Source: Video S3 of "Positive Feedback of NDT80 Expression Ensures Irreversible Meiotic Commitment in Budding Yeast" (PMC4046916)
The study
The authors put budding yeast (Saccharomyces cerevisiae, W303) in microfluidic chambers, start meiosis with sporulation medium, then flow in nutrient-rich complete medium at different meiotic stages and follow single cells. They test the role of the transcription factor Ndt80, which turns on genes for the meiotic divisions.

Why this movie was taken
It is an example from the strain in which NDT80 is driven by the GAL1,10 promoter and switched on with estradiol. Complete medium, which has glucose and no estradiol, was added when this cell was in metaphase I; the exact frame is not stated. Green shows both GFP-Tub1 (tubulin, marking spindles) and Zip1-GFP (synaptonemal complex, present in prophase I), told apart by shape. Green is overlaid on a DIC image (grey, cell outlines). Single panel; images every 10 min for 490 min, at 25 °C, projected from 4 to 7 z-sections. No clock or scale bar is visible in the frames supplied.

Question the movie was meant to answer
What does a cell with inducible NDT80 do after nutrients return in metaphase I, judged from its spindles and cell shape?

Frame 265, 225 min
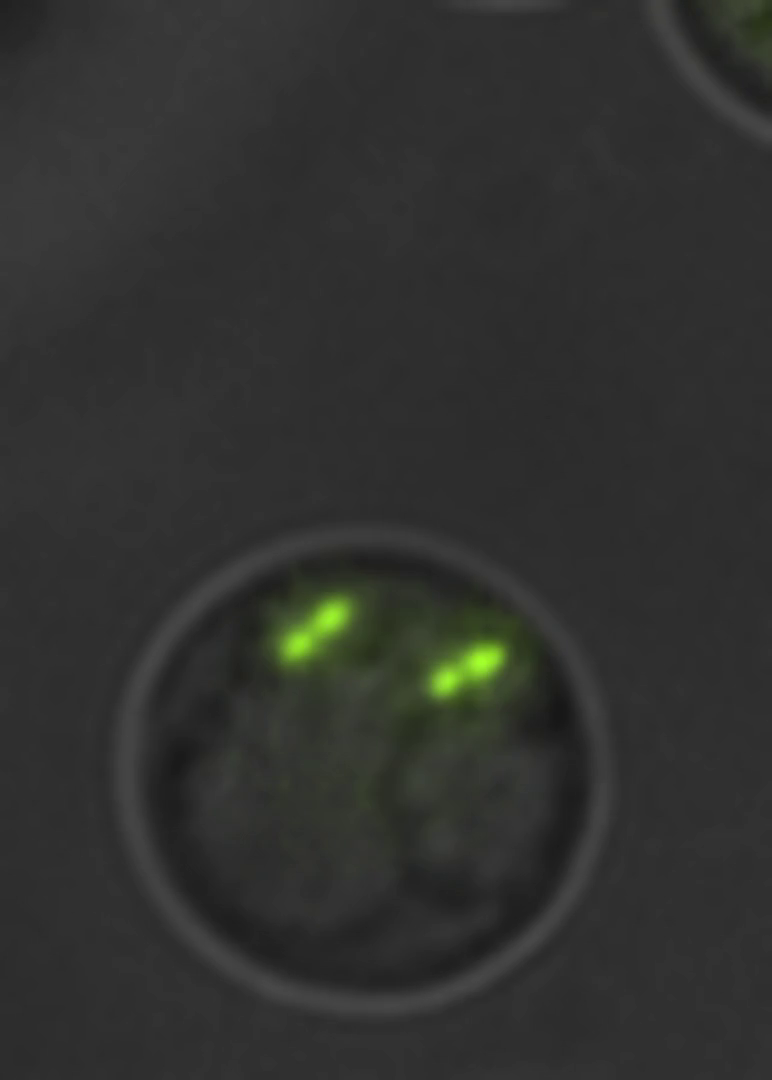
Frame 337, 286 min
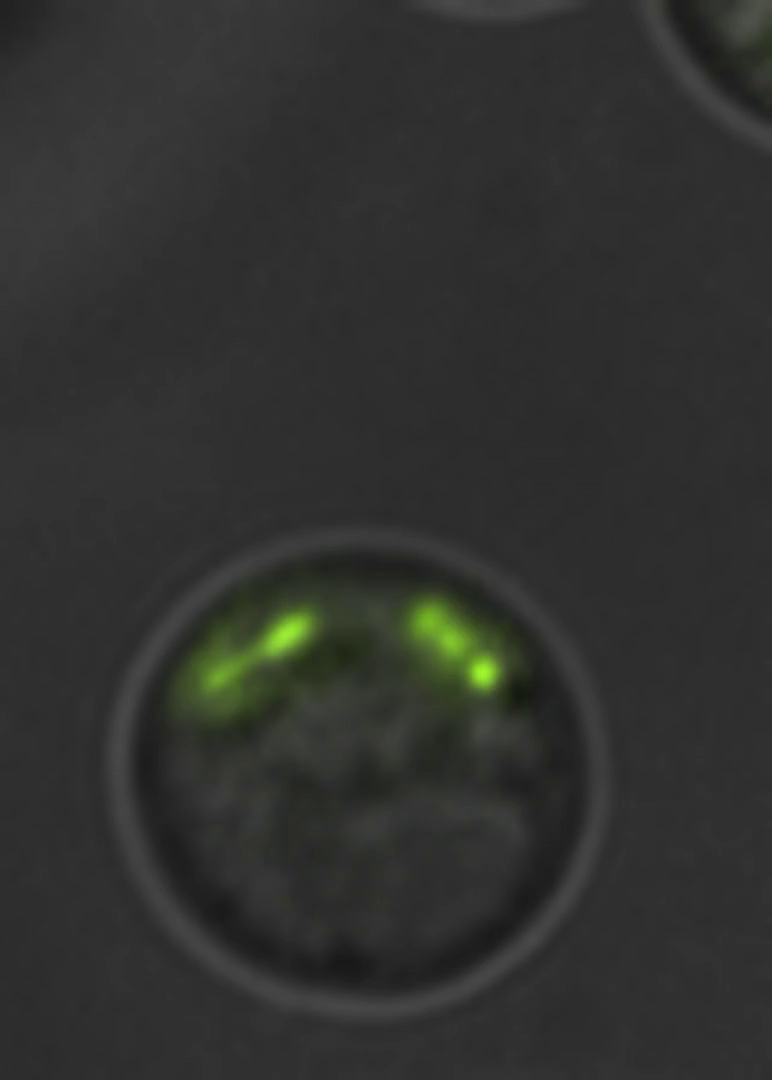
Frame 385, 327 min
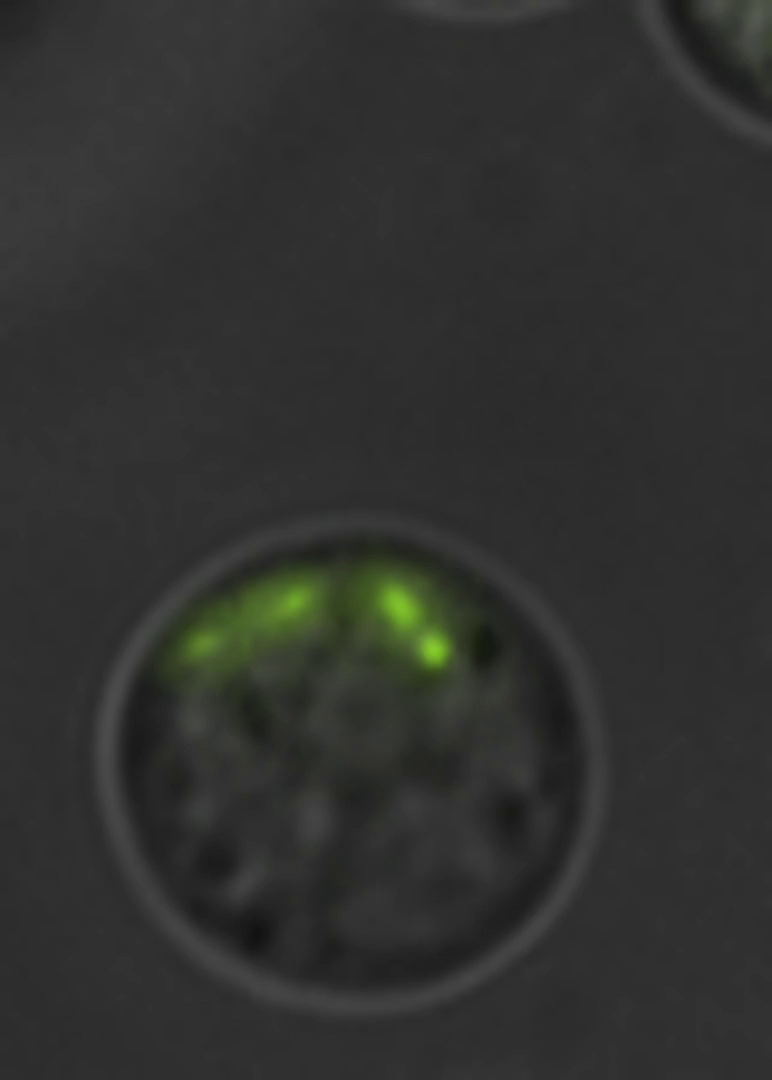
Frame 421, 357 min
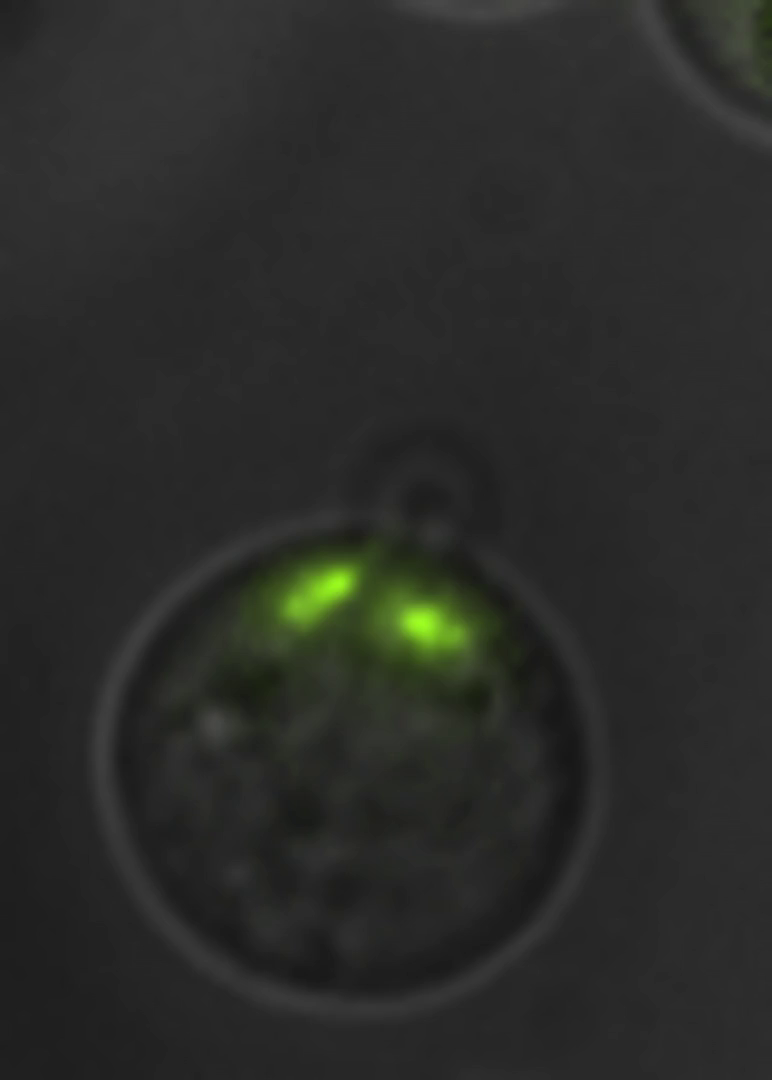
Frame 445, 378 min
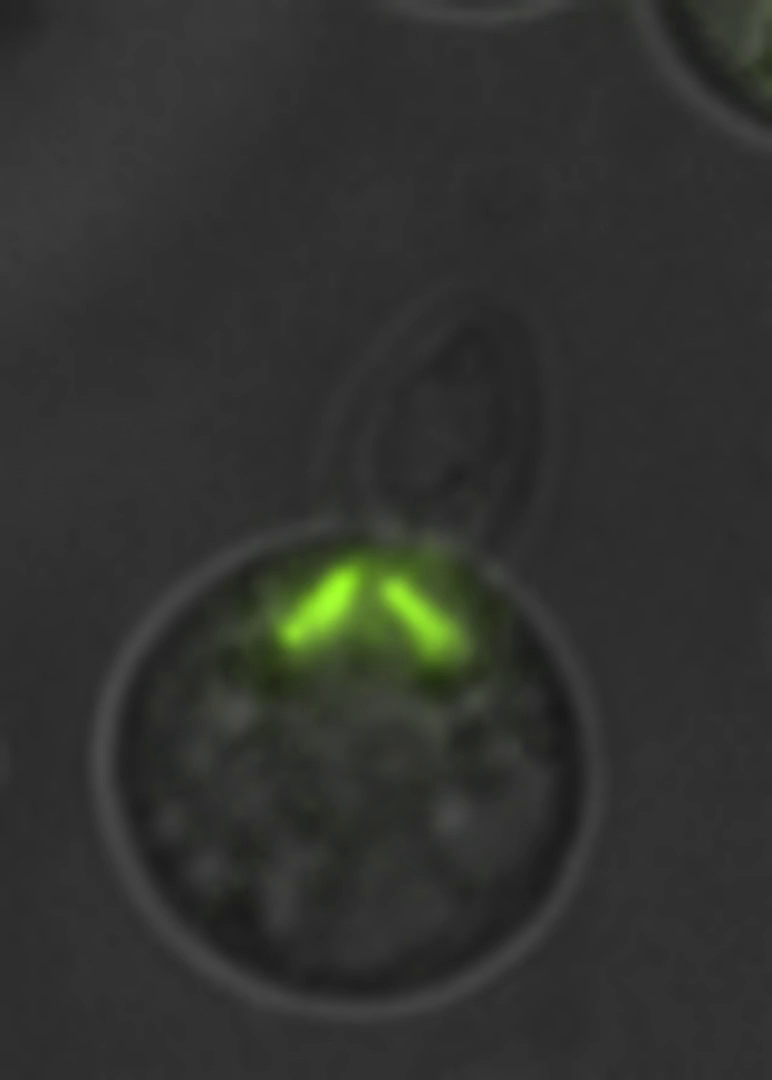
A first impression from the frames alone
The cell starts a bud while keeping two assembled metaphase II spindles. Seen: two bipolar spindles are clear by 225 min. They remain as paired bright foci through bud emergence (347-357 min) and bud growth, and the mother's spindle is still metaphase-like at 439 min. Established: vegetative cells bud from G1, with low Clb-CDK and no bipolar spindle. Inference: the growth programme restarted without resetting the spindle cycle, so a G1-type cortical event ran in a metaphase cytoplasm. Either CDK fell enough to permit budding but not enough to dismantle the spindles, or G1 cyclins acted despite persisting Clb activity. It is unknown whether replication licensing or S phase also occurred around existing spindles; if so, chromosomes could be re-replicated before segregation. The return to budding is what the movie was taken to test; the less expected part is the overlap of states.

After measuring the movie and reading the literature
Two spindles are present before the bud appears
A yeast cell pulled out of meiosis by food grows a bud while it already carries two spindles, which the source paper already reports for this same cell.

This is one cell, and the paper already describes it. What cannot be tested here comes first: with no pole marker and one image every ten minutes, the movie cannot show that the same spindles were kept unbroken, and it carries no reporter for CDK or DNA replication.

The overlap itself is real. The movie is 49 snapshots held for about 12 frames each. Two GFP-tubulin bars appear by about 220 min and are present in every snapshot until one enters the bud neck near 429 min and both elongate near 449 min. The bud is faint at snapshot 33 and definite at 34, about 347 min. Paired foci, however, are resolved in only a few bars at that time.

The bars are not static. From 265 to 337 min they are long and dim; in the next snapshot both are short and bright. They lengthen again later in bud growth.

In the other movies, a spindle precedes the bud in 2 of 2 return-to-mitosis cells, S1 and S4; the committed cell S2 made no bud. S4's marked poles stay apart across budding. The shortening recurs in S4 (154 to 111 px) but not in S1, which lengthens from 119 to 137 px. It is therefore not a rule.

The interpretation is partly supported. The reader offered a partial CDK fall as one option. The paper infers a fall, because Mcm7 entered nuclei after meiosis I in 92% of 27 cells, and at least 74% of 100 cells appeared to have replicated DNA. This speaks against a true metaphase cytoplasm and answers the question of whether licensing and S phase occur. It was shown in other cells, some of another genotype. The order is still open: the Mcm7 image shows single tubulin dots, so licensing may come before the two bars. "Metaphase II" is likewise a label by inference.

The finding is in the source paper: the text states that cells completed meiosis I, assembled two spindles and then budded, Figure 4C shows this cell, and Table S5 gives 33% of such cells fed in metaphase I. Figures 2D, 6A and 6B show related cells. Rebudding after CDK inhibition and short S-phase spindles are known.

What is left is a weak lead: shortening and brightening of the spindle as the bud appears, in 2 of 3 cells, with rotation not excluded. Pole-marked cells imaged every minute or two would decide it.

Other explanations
1. Budding in a true metaphase cytoplasm with high Clb-CDK (reader's second option). FOR: bars persist. AGAINST: Mcm7 licensing, from which the authors infer a CDK fall; rebudding from an M arrest follows CDK inhibition. About 10%. Needs a Clb/Sic1 reporter: not available.
2. Spindles taken down and rebuilt between k32 and k34 (the reader's refutation). FOR: dimming, halo and sudden compaction of both bars in one interval; S4 spindle looks bent or split at some snapshots. AGAINST: bars in all snapshots; S4 poles stay apart. About 20%. Needs poles and faster imaging: not available.
3. The bars are mitotic rather than metaphase II spindles. FOR: both divide in a budded cell. AGAINST: they appear ~120 min before the bud. Cannot be decided from GFP-Tub1.
4. Foreshortening or rotation causes the length change. FOR: projected images, lengths scatter, S3 bars lengthen again at k37 and k40, S1 goes the other way. AGAINST: both S3 bars change together and brighten; S4 shows the same with two measures. About 25%; it does not affect the overlap.
5. Frame repeats or display artefact: understood, do not create the overlap. Under 3%.

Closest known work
Nearest: PMC4046916 (opened; the source). Same cell, same event, with frequencies, licensing and replication; what is left over is only the spindle length change around budding.
PMC10120774 (opened passages): CDK inhibition in spindle-poison M arrest makes yeast rebud without cytokinesis, with Clb2 loss and Sic1 stabilisation. Same: budding restarts from an M state when CDK falls. Differs: mitotic, spindle poison.
PMC2577889 (opened passages): S-phase spindles are shorter than metaphase spindles in budding yeast. Same: a short spindle early in the cycle. Differs: mitosis and HU arrest; not shortening of an existing longer spindle.
PMC5266553 (opened passages): Cdc14 re-licenses SPBs between meiosis I and II; background only, no return to growth.
PMC6602339 (search abstract only): binucleate yeast zygotes; no meiosis.
The authors' earlier Cdk1 return-to-growth paper was searched for by remembered title and not found, so it is untested.

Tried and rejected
Shortening as a general rule at budding: rejected, since S1 measured with one method goes from 119 px (7 snapshots before) to 137 px (4 after), brightness 149 and 149. Shortening that lasts through bud growth: rejected for S3 (k37-40 mean 112 px). Shifting the S4 bud time by one snapshot kept the drop (144 to 116 px). Tubulin loss before budding: rejected, GFP per bar is flat. A fixed-threshold segmentation merged bars with halo and was replaced by axial profiles. Spc42 detection in S1 often found one pole, so S1 pole distances were not used. Tests that could not be run: pole tracking in S3, spindle turnover faster than 10 min, CDK or replication reporters.

